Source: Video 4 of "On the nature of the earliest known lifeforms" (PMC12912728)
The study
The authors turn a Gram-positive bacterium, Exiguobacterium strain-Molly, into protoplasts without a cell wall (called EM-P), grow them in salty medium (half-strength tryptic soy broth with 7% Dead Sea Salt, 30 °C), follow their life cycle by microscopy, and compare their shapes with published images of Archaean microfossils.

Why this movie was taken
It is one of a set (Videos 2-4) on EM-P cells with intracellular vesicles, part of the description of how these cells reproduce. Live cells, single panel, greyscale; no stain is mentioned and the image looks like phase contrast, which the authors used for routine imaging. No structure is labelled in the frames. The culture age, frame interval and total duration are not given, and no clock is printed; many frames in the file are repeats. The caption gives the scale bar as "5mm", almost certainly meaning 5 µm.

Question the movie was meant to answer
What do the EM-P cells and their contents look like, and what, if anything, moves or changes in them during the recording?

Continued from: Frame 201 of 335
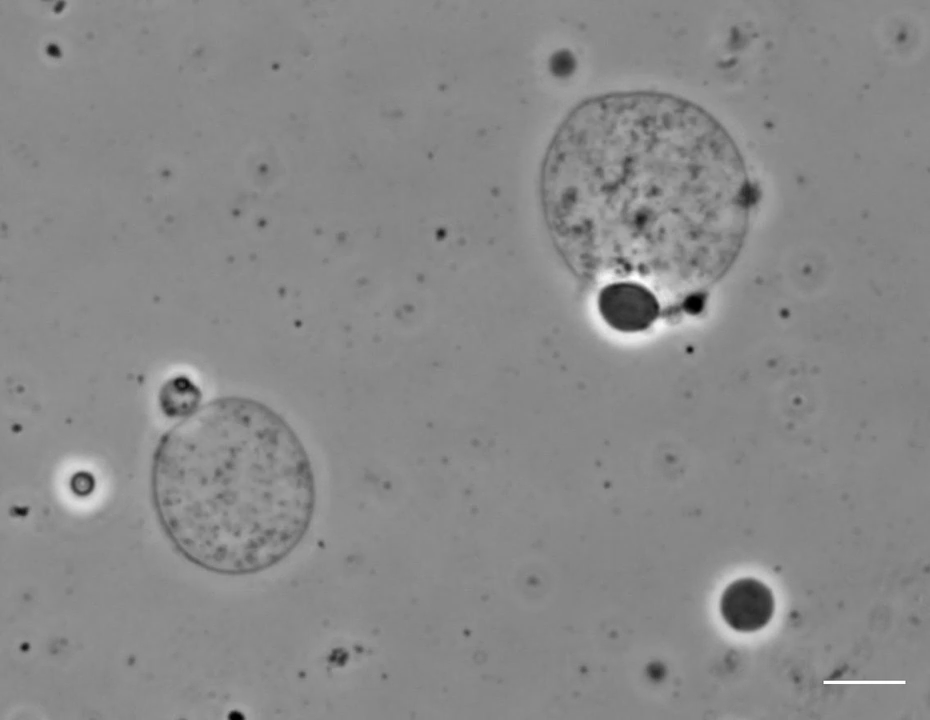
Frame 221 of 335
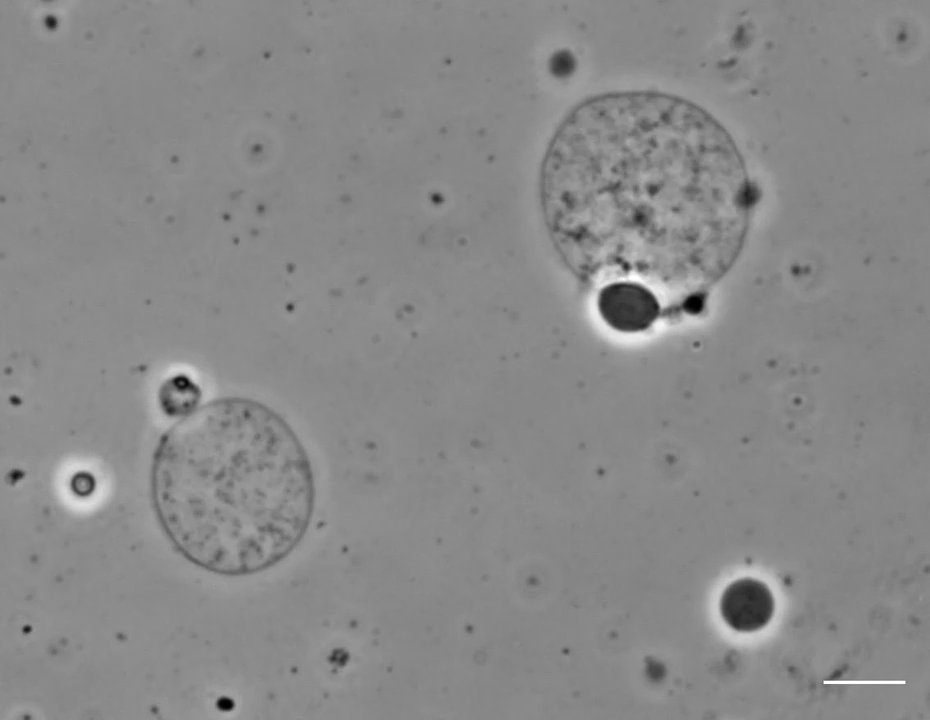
The swollen compartments are still stable sacs, and their fluid contents keep mixing without visible growth, division or release. In the smaller one, particles reshuffle throughout, but some crowd near the lower membrane for most of the interval. Crowding has recurred there, so weak adhesion is possible, though membership changes too much to show a fixed structure. The granule below the contact with the partly emptied cell again stays on the membrane.

In the larger compartment, granules opposite the rim-attached body draw into a darker group while the central body holds position, consistent with loose clustering on or near membrane.

The sharp particle below the strand's dark end moves about 0.5 µm and fades, supporting passage through focus rather than release. The free particle beside the smaller compartment travels about 1.3 µm along its edge without joining it. Other free bodies drift 1–2 µm, and an elongated one turns, as passive flow and tumbling predict. The dense cells and strand are unchanged.

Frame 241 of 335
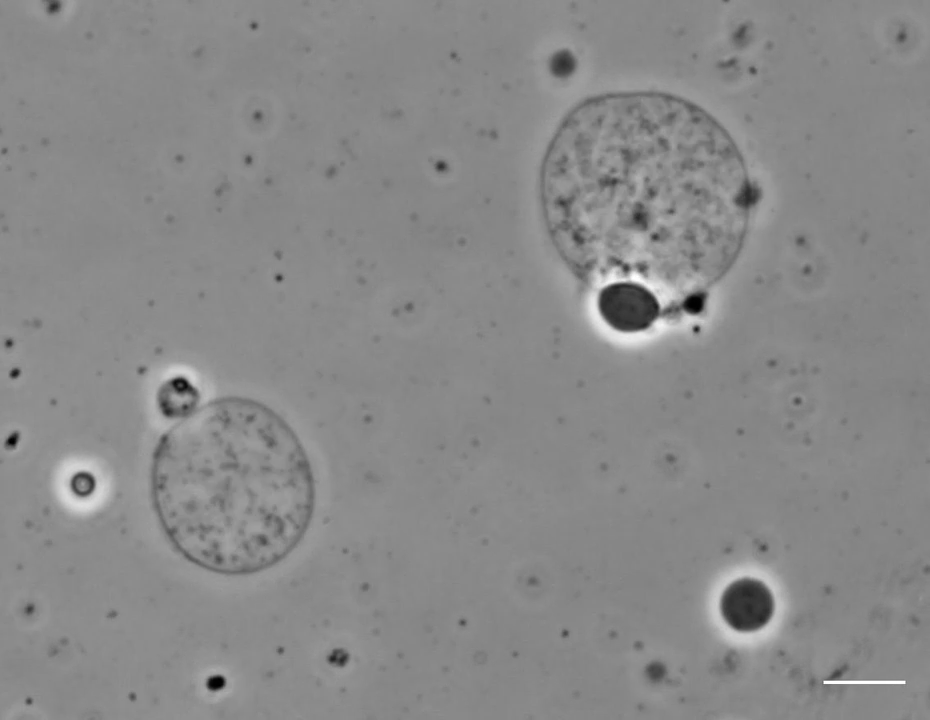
The smaller compartment still behaves as a fluid-filled sac, but particle exchange within it is uneven. The compact granule near the upper membrane, already dark there in the previous interval, stays within about 0.5 µm while others pass, and crowding along the lower membrane persists and thickens on the side away from the partly emptied cell. Both suggest weak, reversible adhesion, or settling near the membrane, alongside Brownian motion. The granule below the contact with the partly emptied cell also persists.

In the larger compartment, the central body and several granules beside the dense oval body keep their places while smaller particles reshuffle, consistent with a tethered subset.

The particle below the strand's dark end sharpens again and moves about 1 µm toward it, following the general drift, as a passing body would. The free particle beside the smaller compartment moves little and then fades, probably leaving focus; entry is not seen. Other free bodies drift about 1.5–2.5 µm. No compartment grows, divides or buds.

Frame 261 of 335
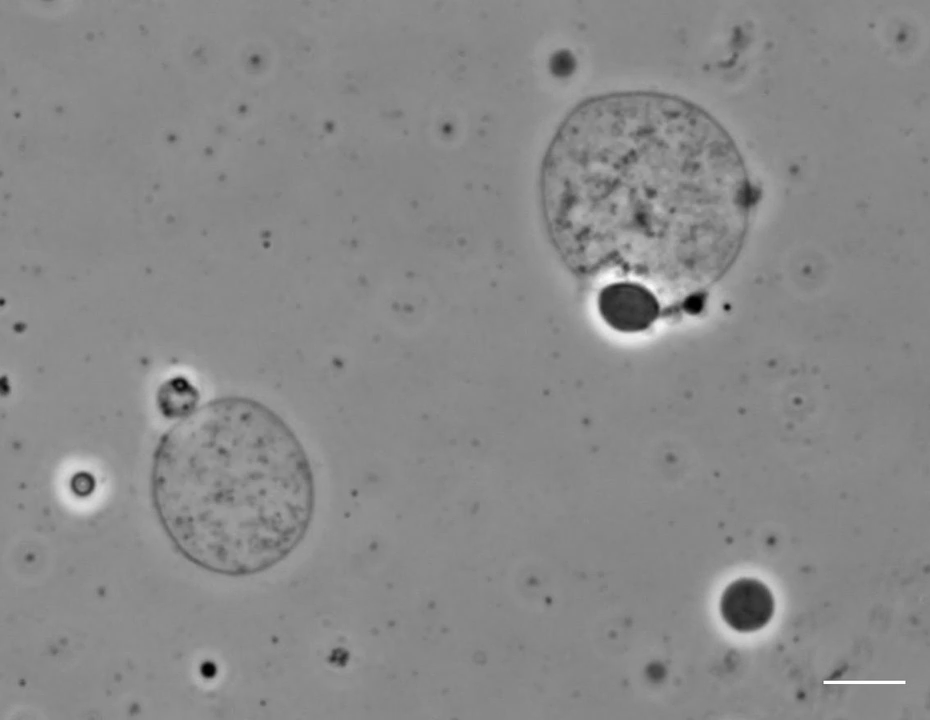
Both swollen compartments remain closed sacs with mobile contents. In the smaller one, a rounded pale patch in the lower half briefly becomes ringed by particles and then breaks up, so it was probably a chance gap rather than a vesicle forming inside. The crowding by the lower membrane thins but remains on the side away from the partly emptied cell. The compact granule near the upper membrane stays within about 0.5 µm, as does the one below the contact, which supports a weakly bound subset.

In the larger compartment, granules beside the dense oval body line up into a short, arched chain while the central body holds place. They may be caught on a common piece of membrane, though none is resolved. They could also be a short string of daughter cells, since EM-P is reported to grow such strings from the vesicle wall (PMC10963365); the shape alone cannot decide.

The sharp particle beside the strand's dark end drifts about 2.3 µm, passing it without sticking, so it is a passer-by, not a released daughter. Farther out, above the partly emptied cell, a sharp dot closes on a fainter one ahead of it, from about 1.4 to 0.6 µm. They were separate bodies beforehand, so this is an encounter in the flow, not division.

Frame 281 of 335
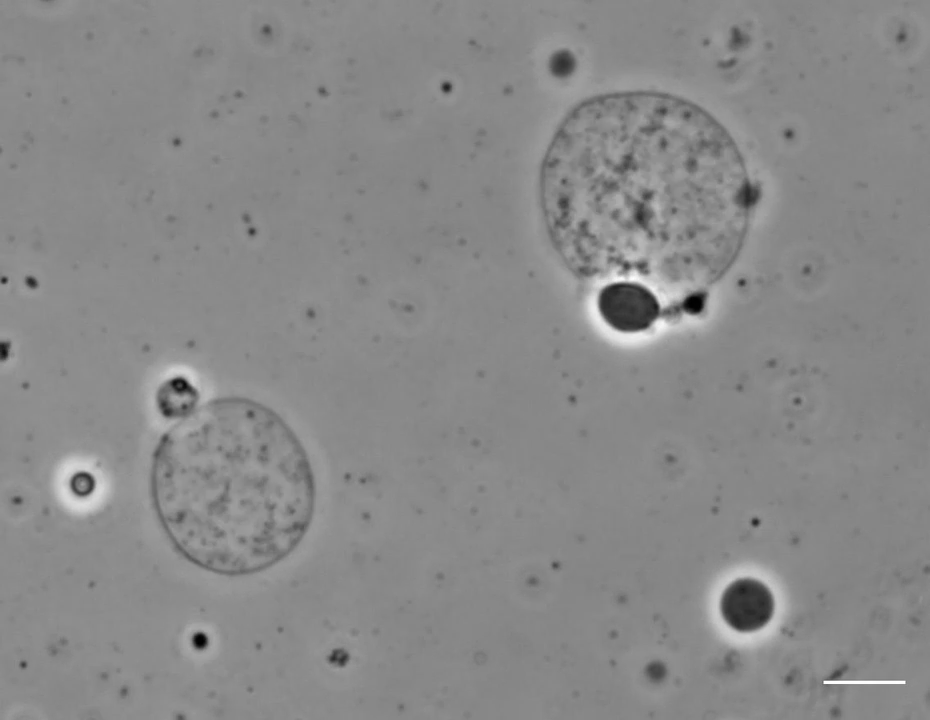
The larger compartment loosens the arched chain of granules beside its dense oval body into a lower row of separate dots, while the central body keeps its place. The arch was therefore not a stable structure, which weakens the idea of a rigid chain, although these granules still remain close to the oval body and may be weakly held there.

In the smaller compartment, particles keep reshuffling and no ringed pale patch re-forms, as expected of a chance gap. The compact granule near its upper membrane and the one below the contact with the partly emptied cell stay put, so a bound minority beside a diffusing majority remains the best reading.

Outside, the sharp and faint dots drift about 1.4 µm together while their spacing wavers between roughly 0.6 and 1.2 µm. They remain two bodies sharing a stream, with no sign of division. The particle passing the strand's dark end moves on another 1.7 µm. Neither compartment grows, divides or releases anything.

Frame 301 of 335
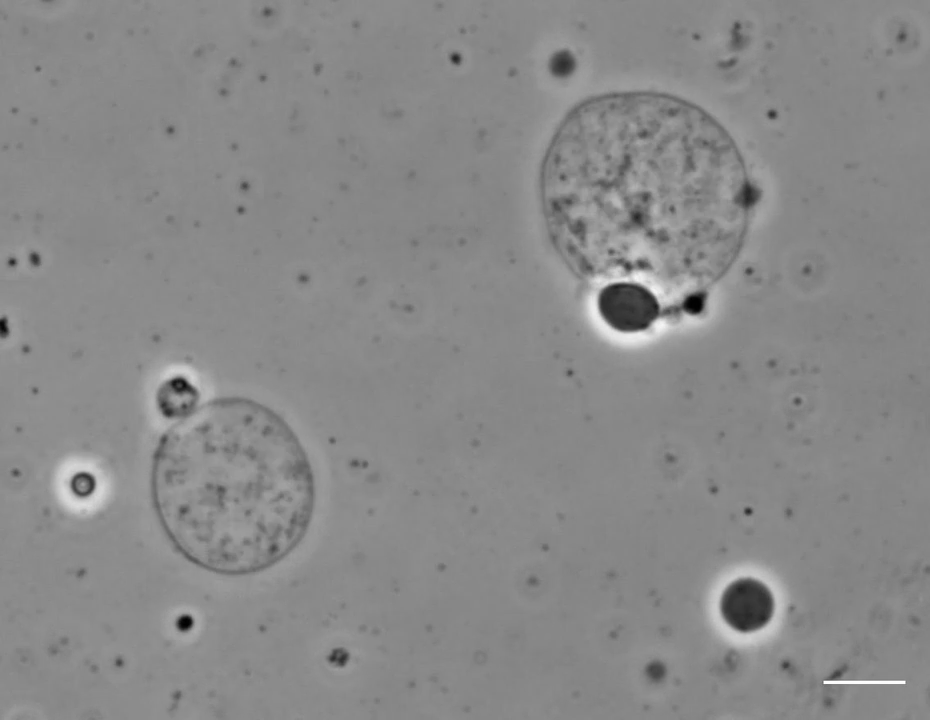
The smaller compartment is still a closed sac with a fluid lumen, and its particles stay crowded along the lower membrane on the side away from the partly emptied cell, densest late in the interval. This crowding has lasted over several intervals with changing members, which favours weak adhesion or settling near the membrane over growth of a structure. The granule near the upper membrane again stays within about 0.5 µm, as does the one below the contact, so both are probably bound.

In the larger compartment, the short row of granules beside the dense oval body and the central body keep their places while smaller particles reshuffle.

Outside, the sharp dot draws level with the fainter one, overtakes it and then sits about 1.5 µm ahead while both drift 1.5–2 µm. One body overtaking another is uneven flow, not daughter separation. Other free bodies drift about 1–1.6 µm. No growth, budding or release is visible.

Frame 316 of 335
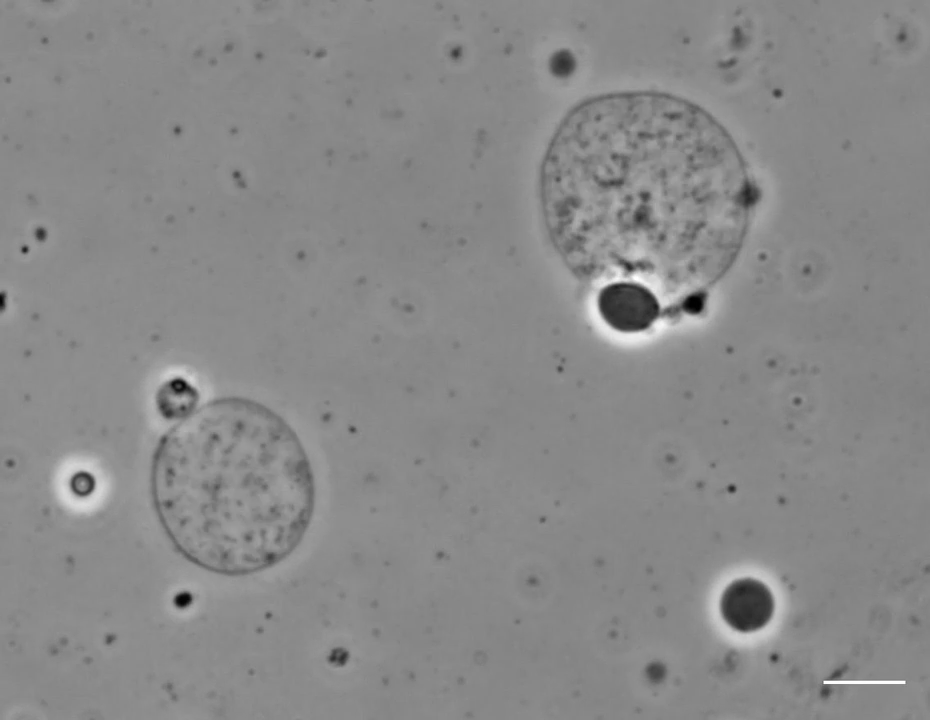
The smaller compartment again disperses its crowd: the particles along the lower membrane spread into a nearly even scatter inside an unchanged outline, as expected of weak, reversible association in a fluid lumen. One dark granule remains near that membrane while its neighbours leave, so it is probably bound there, like the one below the contact with the partly emptied cell. The granule near the upper membrane moves about 0.6 µm, so any attachment there is loose.

In the larger compartment, the row of granules beside the dense oval body merges into a short, slanted dark line. The central body lengthens while staying in place, consistent with a held but flexible cluster. A small curved group also appears above it, with no membrane resolved around it.

Outside, the sharp and faint dots close again from about 1.5 to 0.7 µm apart, as two bodies jostling in uneven flow would. The dense free body below the smaller compartment turns elongated while drifting 1.4 µm toward it, without reaching it. No growth, budding or release is visible.

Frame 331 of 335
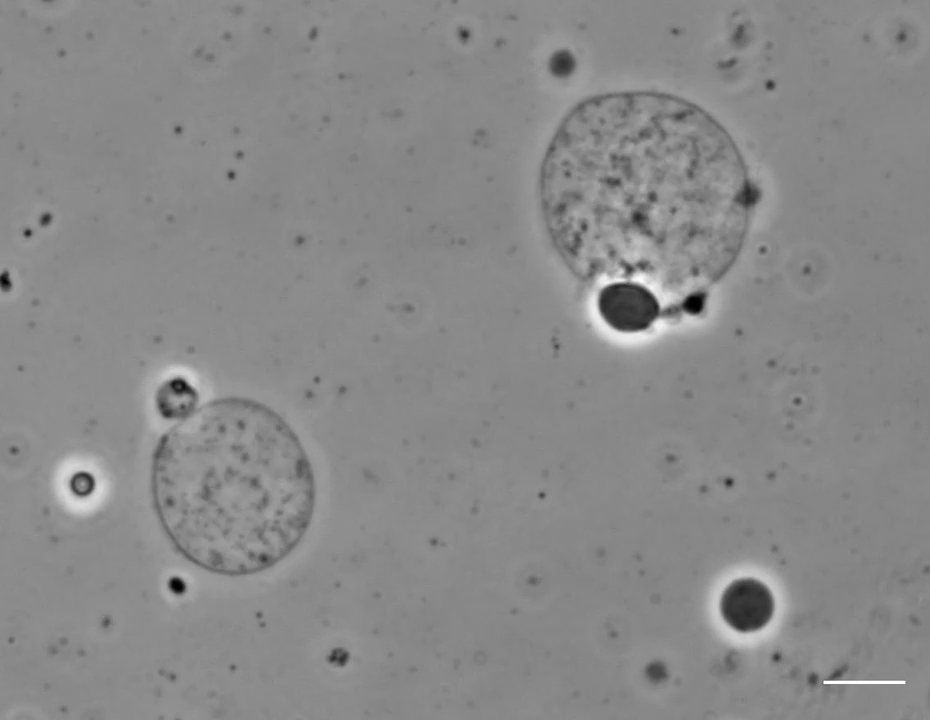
The smaller compartment ends the recording as it began, a closed sac whose particles keep mixing in a fluid lumen. Its particles crowd along the lower membrane on the side away from the partly emptied cell, then redistribute, and a loose curved group surrounds a pale gap near the centre. No membrane outlines that gap, so it is probably another chance grouping. The granule below the contact stays put, and a dark spot on the far membrane is distinct again, so its earlier fading was more likely a focus change or loose binding than permanent loss. The compact granule near the upper membrane has left its long-held place or its focus, so its hold was temporary.

In the larger compartment, the slanted line beside the dense oval body resolves into separate granules, the curved group above the central body disperses, and the central body compacts in place: a held but flexible cluster. This sac's contents have kept changing more slowly than the smaller sac's.

Outside, the dense free body turns and drifts about 1 µm toward the smaller compartment without reaching it. The sharp and faint dots alternately separate and approach, as uneven flow predicts.

Overall, the visible motion looks passive; growth, division and release are not seen, and the particles' identity remains open.

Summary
EM-P protoplasts lack a wall, so membrane, osmotic balance and contents set their form. The movie shows dense, phase-dark cells beside two pale, swollen sacs about 10 and 12 µm across. No clock or frame interval is given, so times are frame numbers. From frame 1 to 331 both sacs keep their outlines while submicron particles inside move without shared direction, as expected of Brownian motion in dilute fluid. The two sacs differ: the smaller one's particle pattern is almost wholly rearranged within 15–25 frames, whereas much of the larger one's survives, especially its central body and the granules near its dense oval body, so many of its particles are probably tethered or clustered. Groups and gaps form and dissolve: a particle-free lane in the larger sac (frame 86, largely filled by 146), a ringed gap in the smaller (around 261). The partly emptied cell's contents keep a fixed arrangement while the whole cell shifts by up to 0.4 µm. Outside, free bodies drift in a slow flow that particles inside do not share, consistent with intact membranes. Some meet and part (frames 1–146 and 241–331), but these were separate bodies beforehand. The dense cells do not visibly change, apart from a slight change in the attached strand (from about frame 166).

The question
The movie answers partly. It clearly shows what the cells look like: dense, uniform cells, a partly emptied cell with clumped contents, and dilute sacs holding many small particles (frame 1). It also clearly shows what moves: loose particles rearrange within stable sacs (compare 1, 86, 181, 261 and 331), some remain nearly fixed, and external bodies drift and tumble. It does not show what the particles are. The same group reports that daughter cells bud into such vesicles while the parent's cytoplasm is depleted (PMC10963365), and companion movies show similar vesicles with far more dense cytoplasm beside them, so daughter cells in late-stage vesicles are the likeliest reading. Membrane vesicles and remnants remain possible, and the motion does not show that the particles are alive. No growth, division, budding or release from a sac is visible: the particle beside the strand (frames 161–281) arrived from more than 8 µm away. Reproduction is therefore not demonstrated; the recording may simply be too short.

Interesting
1. The larger sac mixes more slowly than the smaller, and its granules sometimes line up (frame 261). They may be strings of daughter cells still attached to the vesicle wall, or remnants caught on membrane; I am unsure which. A few granules in the smaller sac also hold position, including one below its contact with the partly emptied cell (frames 1–331). Particle tracking with membrane and DNA dyes and optical sectioning would separate these from settling.

2. The dense oval body at the larger sac's rim is about as large as the lone dense cell. It is probably the parent's residual cytoplasm beside its inflated vesicle, but could be a separate adhering cell. Membrane and DNA dyes, photobleaching of a soluble fluorescent protein across the junction, and earlier time-lapse could decide.

3. The sacs hold their outlines although their lumens look dilute. They may be osmotically balanced, either living compartments or resealed ghosts; balance is likely, viability unknown. A salinity shift would test osmotic response, and a membrane-potential dye with a membrane-impermeant DNA dye would test energization and integrity.

